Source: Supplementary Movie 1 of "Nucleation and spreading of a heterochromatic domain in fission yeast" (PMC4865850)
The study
The authors put the H3K9 methyltransferase gene clr4+ back, by a genetic cross, into Schizosaccharomyces pombe whose mating-type region has no H3K9 methylation because clr4 was deleted. They then follow reporter genes in single cells and model the kinetics.

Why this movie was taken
It is one time-lapse example of clr4+ progeny, from germinated spores to a microcolony, in a growth chamber with minimal medium under an epifluorescence microscope (100x objective). Single panel, overlay of two channels. Green: YFP (called GFP in the caption) at the EcoRV site near mat3-M in the mating-type region; in control strains it is expressed without Clr4 and repressed by established heterochromatin. Red: mCherry at the euchromatic ura4 locus, a reference that does not depend on Clr4. Both proteins are targeted to the nucleus; nuclei with both look yellow-green. Frame interval and scale are not given for the file, and many frames are repeats (about 50 distinct of 146).

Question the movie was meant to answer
After clr4+ is returned, does expression of the mating-type reporter change in individual cells, when, and how do related cells compare?

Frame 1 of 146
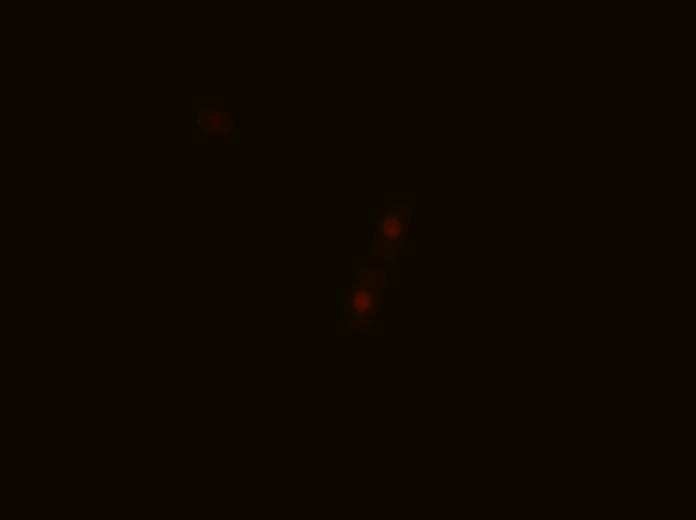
These fission yeast have just regained Clr4, the only H3K9 methyltransferase in *S. pombe*, and carry a mating-type region inherited without H3K9 methylation. In established heterochromatin, Clr4 is known to bind the mark it makes, so methylation spreads from nucleation sites such as cenH and is copied after replication. HP1 proteins and histone deacetylases then restrict transcription. The experiment asks when each cell rebuilds this state from nothing. YFP near mat3-M reports whether the region is still open, and mCherry at ura4 reports general expression. Because existing YFP must be diluted or degraded, its fluorescence should lag behind the silencing itself.

At the start, two nuclei contain detectable but weak mCherry, so the euchromatic reporter has been expressed. They lie in slender cell bodies joined end to end, probably sisters from a first division after germination. A third, weaker signal sits in a smaller, isolated cell, perhaps a spore or recent germling; it may be autofluorescence and not nuclear reporter. mCherry dominates, and YFP is not clearly resolved even after brightening. That cannot yet be read as silencing: spores and young germlings may simply have accumulated little reporter, and YFP may still rise if the locus is open.

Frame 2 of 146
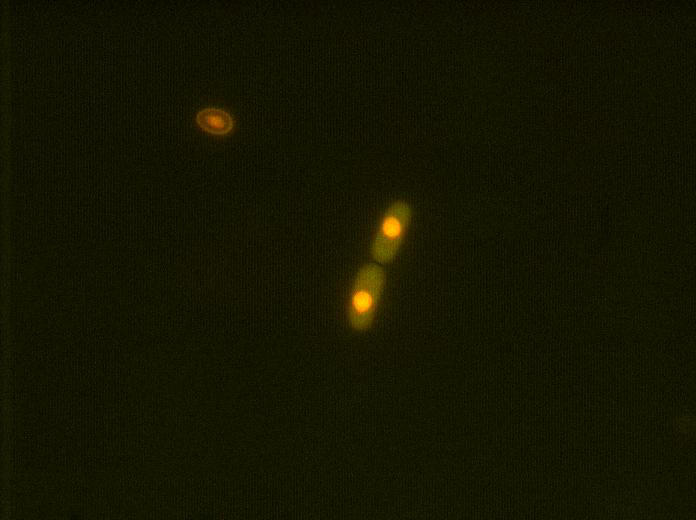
Both sister cells carry YFP alongside mCherry in their nuclei, so the mating-type reporter has been expressed in this lineage; in the first frame YFP was simply too dim to resolve. The whole field, background included, brightens at once while the cells keep their arrangement, so this is a display change and not a burst of expression.

The YFP cannot show whether Clr4 has begun methylating the locus, because stable protein made earlier, perhaps even before the cross, would persist. The sisters match closely in both reporters, as expected if they split one mother nucleus's reporter pool, so they are not independent evidence of an open state. The diffuse cytoplasmic signal is probably autofluorescence plus some reporter outside the nucleus.

The isolated cell is small and oval with a bright rim and a weak centre, which fits an ungerminated spore whose wall fluoresces.

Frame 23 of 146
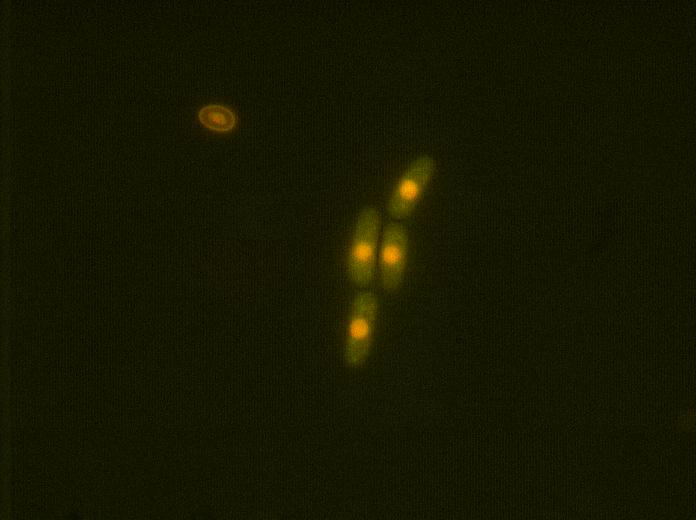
Both sisters completed a cell cycle almost in step, so the lineage now has four cells, and the reporter made earlier has been shared among more nuclei. Each cell first lengthened with its nucleus near the middle, then showed two separated nuclei, then divided across the middle. Fission yeast mitosis is closed, so nuclear reporter is largely partitioned directly between the daughter nuclei. The inner daughters then slid alongside each other, and the four are elongating again.

All four nuclei still hold YFP with mCherry but are dimmer than the starting pair. The two reporters do not fall equally: nuclear mCherry has roughly halved, and was already down by about a quarter to a third before either nucleus divided, while YFP has dropped by only about a quarter. Growth and bleaching could explain the mCherry loss. YFP's better retention fits some continuing transcription at mat3-M and gives no sign of silencing. One inner nucleus was briefly brighter just after division, but in both reporters, so this does not point to mat3-M. Clr4 may already be methylating the region, but no cell shows this yet.

The isolated cell has not grown, supporting a dormant or inviable spore.

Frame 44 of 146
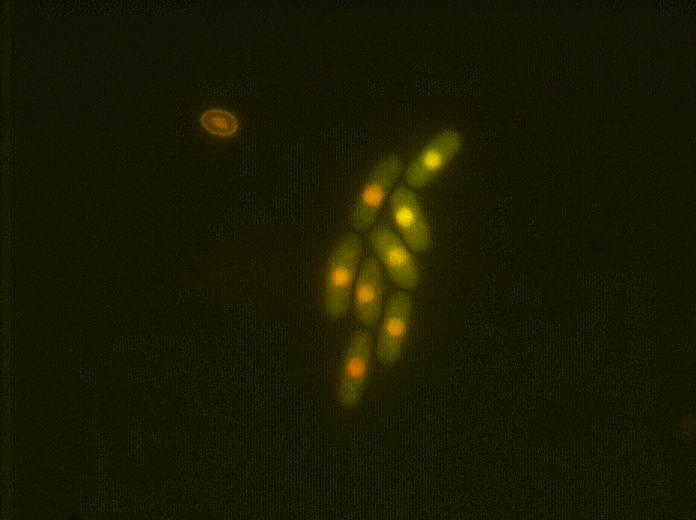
The lineage has gone from four cells to eight, and its two branches now differ in mating-type reporter output. By position, the outer upper cell and the inner cell below it are probably sisters. Their nuclei gained YFP before dividing while mCherry did not, and they divided slightly later than the other pair. The upper cell's two daughters are now the most YFP-rich, so at least there mat3-M is probably open and making new YFP; dilution alone would not raise it. The inner cell's daughters differ: one stays intermediate while the other becomes more mCherry-dominated.

The other pair's four descendants have less YFP than the upper cell's daughters, but three of them still hold nearly as much as their mothers did at the four-cell stage. Keeping that level through a cell cycle requires new reporter, so mat3-M is probably transcribed there too, at a lower rate. Only the outermost cell has clearly dropped, by about a quarter. Clr4 may have begun silencing in that cell, but lower or bursty transcription could look the same. Similarity among relatives fits an inherited chromatin state, though shared protein also contributes.

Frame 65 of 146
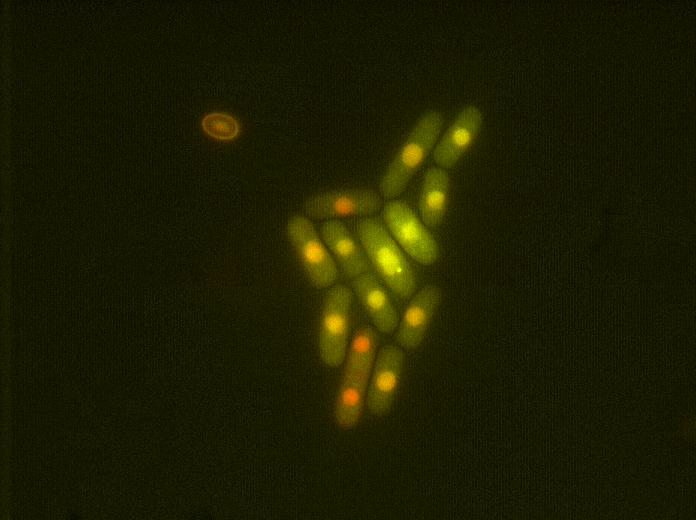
The mating-type region now appears transcriptionally active in most of the lineage, so YFP is accumulating faster than division dilutes it. The colony has gone from eight cells to 13 with 14 nuclei, yet most branches have gained nuclear YFP in absolute terms and relative to mCherry, including several cells in the branch that had less. This weakens the case for silencing across that branch; low or bursty expression fits better.

Two groups stand out. In the lowest cell, both daughter nuclei stay mCherry-dominated; the cell has divided its nucleus but not visibly separated. This is the best candidate for early repression by Clr4, though low output is still possible. One daughter of the upper left cell also stays YFP-poor while its sister gains YFP, so sisters can diverge.

Conversely, two central cells have widened without dividing and carry strong YFP in nucleus and cytoplasm. Delayed division may add to their accumulation, although mCherry has risen in only one of them. Bright dots in YFP-rich cells show in both reporter channels at the same place, so they are more likely autofluorescent granules than aggregates of the mating-type reporter.

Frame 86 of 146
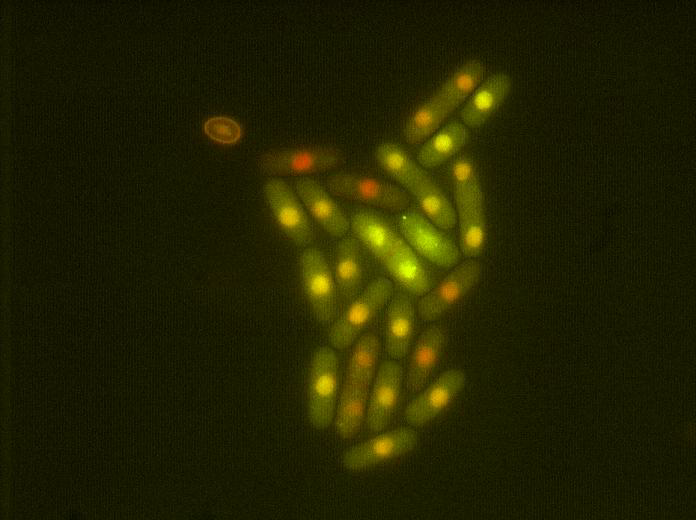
Loss of mating-type expression is now appearing cell by cell and passing to daughters, while most of the lineage, now 22 cells, keeps YFP. The YFP-poor cell along the colony's upper left edge divided, and both daughters keep bright nuclear mCherry with less than half the YFP of most relatives, still falling. Near the lower right edge, a cell's YFP fell by about a third and both daughters stayed low. At the tip farthest from the spore, one cell's YFP also fell by about a third while its sister's descendants kept it, so the switch seems to be made individually. Halting transcription at mat3-M would do this, with growth diluting old YFP. Clr4-dependent silencing copied through division is the likely cause where the loss is deepest; in the two partial cases a pause or reduced transcription fits as well.

I overrated the lowest binucleate cell as a silencing candidate: it never separated, and its mCherry also faded, suggesting general decline. The wide central cells also look unwell. One has two nuclei without visible separation. In the other, YFP is spread through the whole cell while nuclear mCherry has lost about half its signal, so its YFP excess cannot simply be undiluted reporter.

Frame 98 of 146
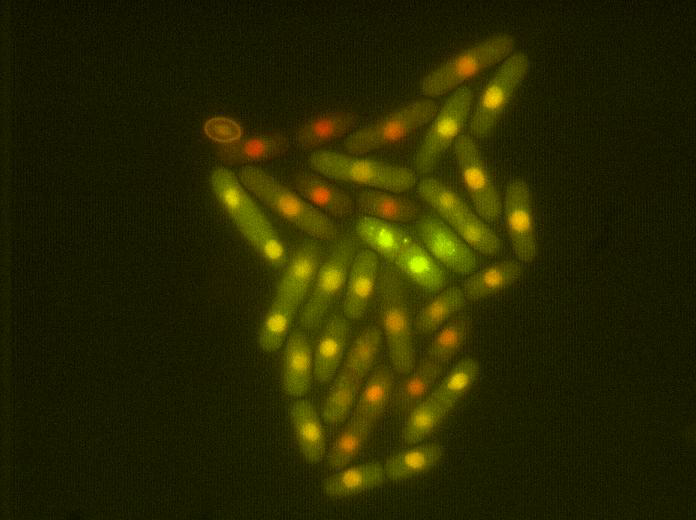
The low-YFP state is now being inherited through successive divisions, the behaviour expected once Clr4-made methylation is copied onto daughter chromatin. The two YFP-poor cells near the spore divided almost in step, and all four daughters kept bright nuclear mCherry with very little YFP. At the far tip, the YFP-poor cell separated into two daughters with about half the YFP of the YFP-rich pair beside them. Persistent mCherry argues against general loss of expression.

More cells may be switching. Toward the lower end, one nucleus shifted from mixed signal to mCherry-dominated before dividing, and both daughter nuclei stayed so. Another on the left lost YFP relative to mCherry without dividing, so growth and turnover were probably removing old protein.

My earlier reading of the lower right pair was too simple: one member stayed YFP-poor through nuclear division, but the other's daughters look slightly more YFP-rich, suggesting a transcriptional pause or unstable silencing. Most of the roughly 30 cells still carry YFP. The wide binucleate cell now has a septum and is cleaving between its nuclei; the other wide cell still does not divide.

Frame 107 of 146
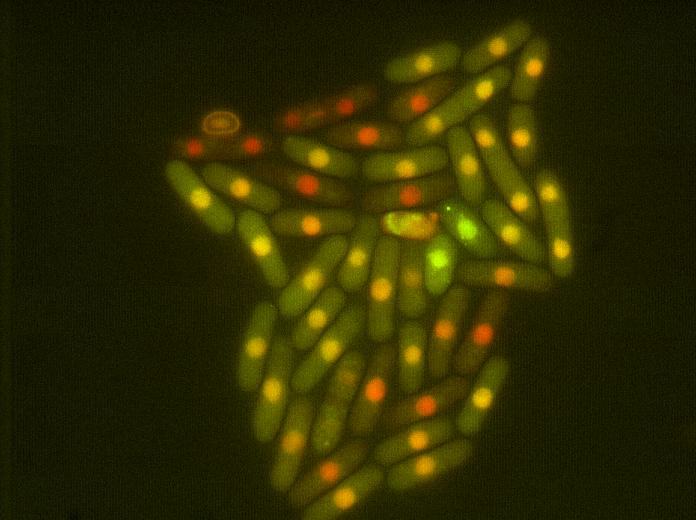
The YFP-poor state is proving durable in some branches but reversible in others. The four YFP-poor cells near the spore keep bright nuclear mCherry with very little YFP. Two have divided their nuclei, one showing an mCherry thread between its separating nuclei, so silencing there appears to be entering another generation. At the far tip, the two YFP-poor sisters diverged: one gave two mCherry-dominated daughters, while the other's daughters rose about half as high again in YFP soon after division. Dilution cannot add YFP, so mat3-M was probably transcribed again, through incomplete silencing or the end of a pause. I was therefore too quick to count both sisters as inheriting silence.

The left-hand candidate's daughters also regained some YFP. In contrast, the lower right daughters that had looked more YFP-rich slipped back toward mCherry, so that gain was brief. Both daughters near the lower end stay YFP-poor.

The cleaving wide cell separated. One half then shrank and lost its distinct nucleus, its two signals mixing, which suggests death. Most of the roughly 45 cells still express YFP.

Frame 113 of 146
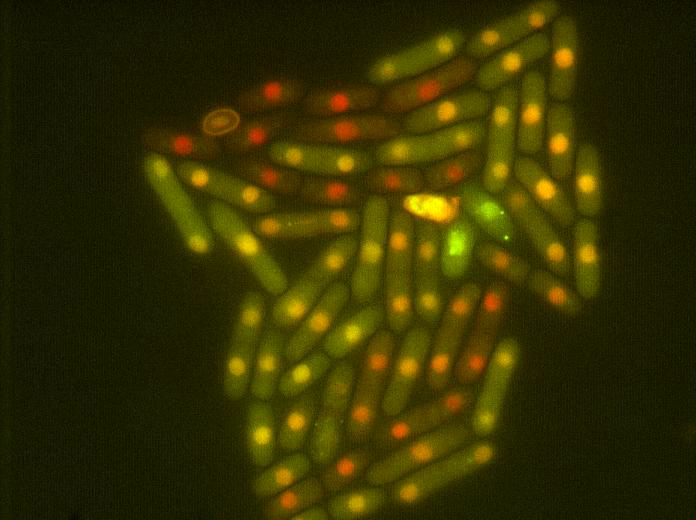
The YFP-poor state is now being inherited consistently in the branch near the spore. Its four mCherry-dominated cells all completed division and gave eight daughters, each with bright nuclear mCherry and only about a quarter to a third of the YFP of expressing neighbours. Beside them lie two mCherry-dominated cells of different recent ancestry, the far-tip sisters that lost YFP later; they lengthened without regaining it. Independent pauses in transcription would rarely persist in so many relatives, so Clr4-made methylation copied onto daughter nucleosomes is the likely explanation, though this movie does not show methylation itself.

Lower in the colony, the most mCherry-dominated cell and some neighbours also passed low YFP to both daughter nuclei. Others stay intermediate, perhaps because old YFP is still diluting or repression is partial. Most YFP-positive cells kept their signal through division, so having Clr4 has not switched the whole colony together.

The two wide YFP-rich cells still have not divided. Their mCherry is only about half that of neighbours, so failure to dilute stable protein cannot alone explain their bright YFP. Their collapsed neighbour brightened in both channels across its whole body, which fits dead-cell autofluorescence and not reporter expression.

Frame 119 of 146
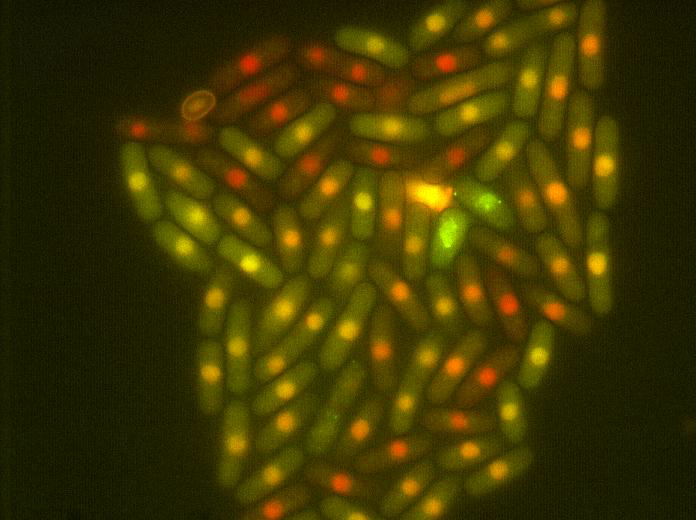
The low-YFP state near the spore has held through yet another division, and it now contains cells from two separate losses. Eight belong to the branch that went YFP-poor first. The two far-tip sisters that had only lengthened have now divided, adding four more, so 12 YFP-poor cells lie together. Two of the eight already contain paired daughter nuclei, and a third has an elongated nucleus that is probably in mitosis. None has regained YFP. One of the 12 has a faint nucleus, which may be out of focus. Growth this brisk argues against poor health, and repeated dilution without recovery fits Clr4-dependent silencing that is copied at each replication.

Cells lying between these silent rows also divided, yet their daughters kept YFP. Neighbours in the same surroundings hold opposite states, so the state seems to follow ancestry rather than local conditions.

Lower in the colony, the most mCherry-dominated binucleate cell separated into two daughters that are still YFP-poor. Several of its neighbours remain intermediate through division. They may be diluting old YFP after recent silencing, or transcribing at a reduced level. The wide YFP-rich cells still have not divided.

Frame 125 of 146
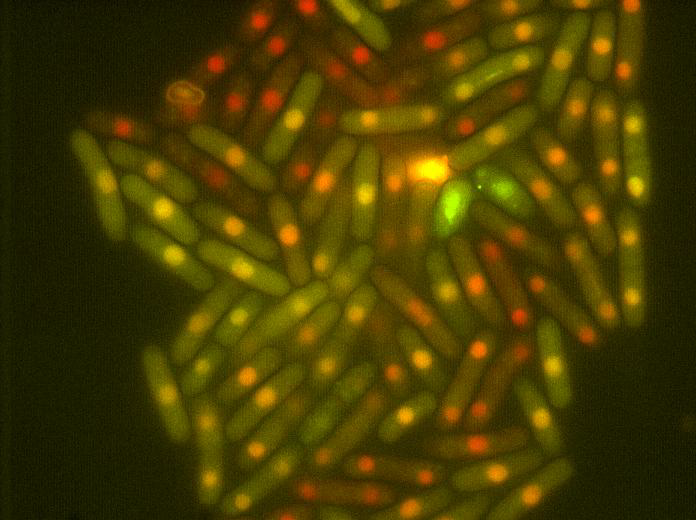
Silencing is now spreading mainly by inheritance, as YFP-poor cells multiply and pass their state on. Among the YFP-poor cells near the spore, several that held paired or elongated nuclei have separated, and every daughter nucleus I can follow keeps mCherry without regaining YFP. Cells are leaving the field, so I cannot count the whole group. Lower down, the most mCherry-dominated cell and its sister both divided their nuclei, and all four products stay YFP-poor.

Beside them, an intermediate cell divided its nucleus and both products kept about the same YFP-to-mCherry balance, roughly half as much YFP as mCherry. It therefore shows partial or reduced expression held through mitosis, not a further step toward silence. Cells along the outer edge also divided their nuclei and kept clear YFP. Repression is therefore still uneven across the colony.

One YFP-positive cell carries a thin streak of both reporters between its separated nuclei, probably remaining nucleoplasm in the bridge of closed mitosis. The wide YFP-rich cells remain undivided.

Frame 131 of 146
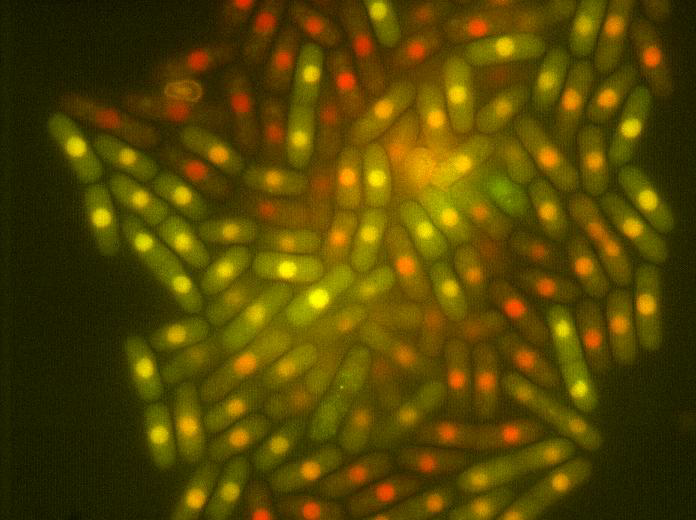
The lineage is passing both expression states through another round of division, so having Clr4 has still not moved all cells into the silent state. Two central cells lying side by side show this well. One is mCherry-leaning and its neighbour YFP-rich; they divided almost in step, and each pair of daughters kept its parent's YFP-to-mCherry balance. Shared protein helps sisters match, but the persistent contrast suggests different transcription at mat3-M.

Near the spore, traceable YFP-poor cells show no recovery, while a YFP-positive cell among them has formed two YFP-positive compartments. Lower down, another mCherry-dominated cell divided its nucleus, and both products stay YFP-poor. Several cells toward the left, most clearly the broad one, brightened in both reporters together with little change in balance. Better focus or light from crowded neighbours could do this, so it is not a rise specific to mat3-M; they simply remain YFP-positive.

The wide YFP-rich cells and the dead cell dimmed and blurred as neighbours crowded over them. They were probably pushed out of focus, so this cannot be read as silencing.

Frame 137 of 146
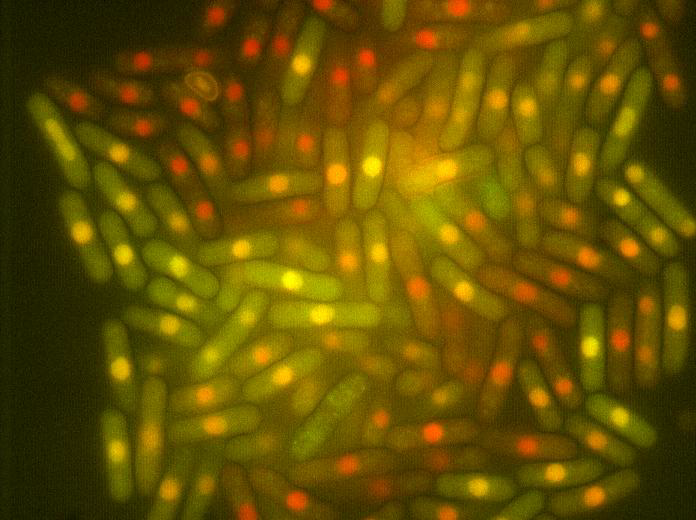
Both expression states are being copied through another division side by side, and the low-YFP state is still gaining cells. At the lower right, the YFP-rich binucleate cell separated into two daughters that kept strong YFP. Next to it, an mCherry-dominated cell lengthened without regaining YFP, and another nearby divided its nucleus with both products staying YFP-poor. Shared growth conditions therefore do not set the state; local chromatin at mat3-M probably does. An intermediate cell beside them also divided its nucleus, and both products kept roughly its YFP-to-mCherry balance, so an in-between level can pass through mitosis too.

Near the spore, more YFP-poor cells have appeared and one has just divided its nucleus, again without recovery. At the left tip, a YFP-positive cell has an elongated nucleus, so it is probably in mitosis with its locus still expressed. Some outer-edge nuclei look less YFP-rich, but dilution, bleaching or focus could explain that.

The binucleate cell that never separated, once a silencing candidate, is now granular and lacks a distinct nuclear signal. Its fluorescence probably reflects poor health, not mat3-M activity.

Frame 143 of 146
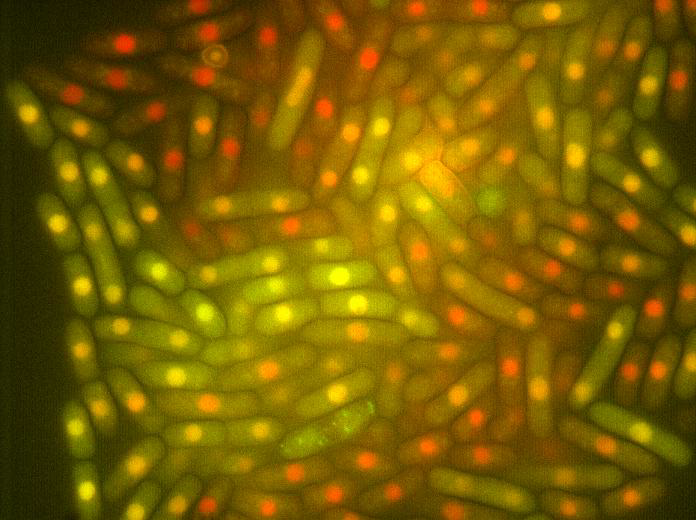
Both expression states have passed through one more division, so even near the end of the movie many cells with Clr4 have not silenced mat3-M. In the colony's centre, two YFP-rich cells lying side by side divided their nuclei and then separated, and all four daughters are still strongly YFP-positive. The neighbour to their left did the same, and its daughters look richer in YFP relative to mCherry. Dilution alone would not do that, so mat3-M is probably still being transcribed there. The elongated nucleus at the left tip was indeed in mitosis: it gave two YFP-positive daughters.

The contrasting central neighbours above them have both divided their nuclei again, each pair keeping its parent's balance. Near the spore, YFP-poor cells still show no recovery beside a YFP-positive cell whose nucleus is elongating, probably entering mitosis.

Intermediate cells remain less predictable: one lower-left cell's daughters look slightly more YFP-rich than their mother, which fits partial or fluctuating repression better than steady progress to silence.

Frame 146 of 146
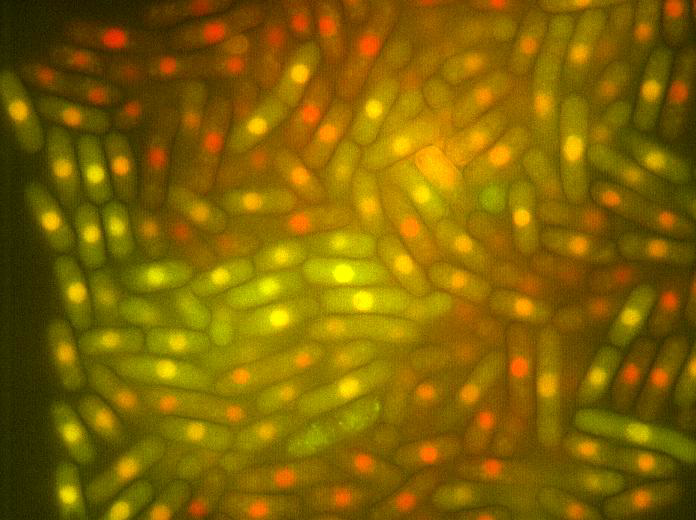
The colony ends with silent and expressing cells still growing side by side. Near the spore, the YFP-positive cell with the elongated nucleus was indeed in mitosis. It has given two clearly YFP-positive daughters, while the YFP-poor cells around them show no recovery. Binucleate YFP-positive cells along the left and lower right have also separated, and their daughters kept YFP, so mat3-M is probably still open there.

In the lower left, two intermediate cells divided their nuclei and all four products kept their mother's balance, with about half as much YFP as mCherry. Their nuclear YFP barely exceeds the glow of the crowded cells around them, so they may be closer to silent than they look.

Returning Clr4 therefore did not silence this lineage in one step. YFP loss began at different times in different branches, usually persisted through division and sometimes reversed. A rare, local establishment event at mat3-M, then copied by Clr4, would explain this. The movie shows reporter output, which lags transcription, and not methylation itself.

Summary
Clr4 methylates H3K9, and in established heterochromatin it binds its own mark, allowing silencing to spread and be copied after replication. Here it met a mating-type region without that mark. Two probable sister cells carried both reporters by frame 2, then became four cells by frame 23 and eight by frame 44. Silencing was not immediate: mCherry halved by frame 23 while YFP fell by only about a quarter, and nuclear YFP then rose in most branches by frame 65, so mat3-M was probably being transcribed.

One cell near the spore stayed YFP-poor at frame 65. Its YFP-poor descendants numbered two at frame 86, four at frame 98 and eight at frame 113, all keeping mCherry, and their YFP sank gradually to a quarter to a third of that in expressing neighbours. Other branches lost YFP separately, recognizable by about frame 86. One far-tip lineage split: one side regained YFP by frame 107, while the other stayed low and brought the YFP-poor group near the spore to 12 by frame 119. From frame 131 to 146, YFP-poor, intermediate and YFP-rich cells grew side by side. Establishment that is rare and local to each cell's mating-type region, followed by inheritance, would explain this mosaic.

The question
Yes, mating-type expression changes, but cell by cell. The first durable YFP-poor branch is recognizable by frame 65, after about three to four divisions, and others appear by about frame 86. Sisters can differ, yet daughters usually keep their mother's state (frames 86–119), and opposite states persist among neighbours to frame 146. Retained mCherry argues against general loss of expression.

The answer is clear for asynchronous, mostly heritable loss, but only partial for timing and cause. YFP dilution over several divisions delays the readout, no frame interval is given, crowding blurs late cells, and this movie contains neither a clr4-deleted control nor a methylation measurement.

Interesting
1. The intermediate cells sometimes regain YFP, and one far-tip cell with low YFP had daughters about half as bright again by frame 107. Other intermediate cells pass their in-between balance to both daughter nuclei (frames 119–146). New silencing may be unstable before methylation covers the region, or transcription may simply pause. I am moderately sure of the reversal, less of its cause. Live mat3-M transcript imaging, with and without Clr4, would separate these.

2. The wide central cells divided late or not at all while YFP stayed unusually strong (frames 65–113), and one daughter cell apparently died. Their mCherry fell to about half or less, so delayed division concentrating stable reporter cannot be the whole story; autofluorescence of sick cells or loss of nuclear mCherry may contribute. I am confident of the opposite trends, not their cause. Imaging similarly arrested cells without YFP would test for autofluorescence.

3. YFP-rich cells also have brighter cytoplasm than YFP-poor cells (frames 98–125), about twice as bright or more, so some reporter probably lies outside the nucleus, beyond the autofluorescence I stressed earlier. Incomplete import is possible, as is out-of-focus nuclear light. I am fairly sure of the difference; confocal imaging with reporter-free cells would test it.

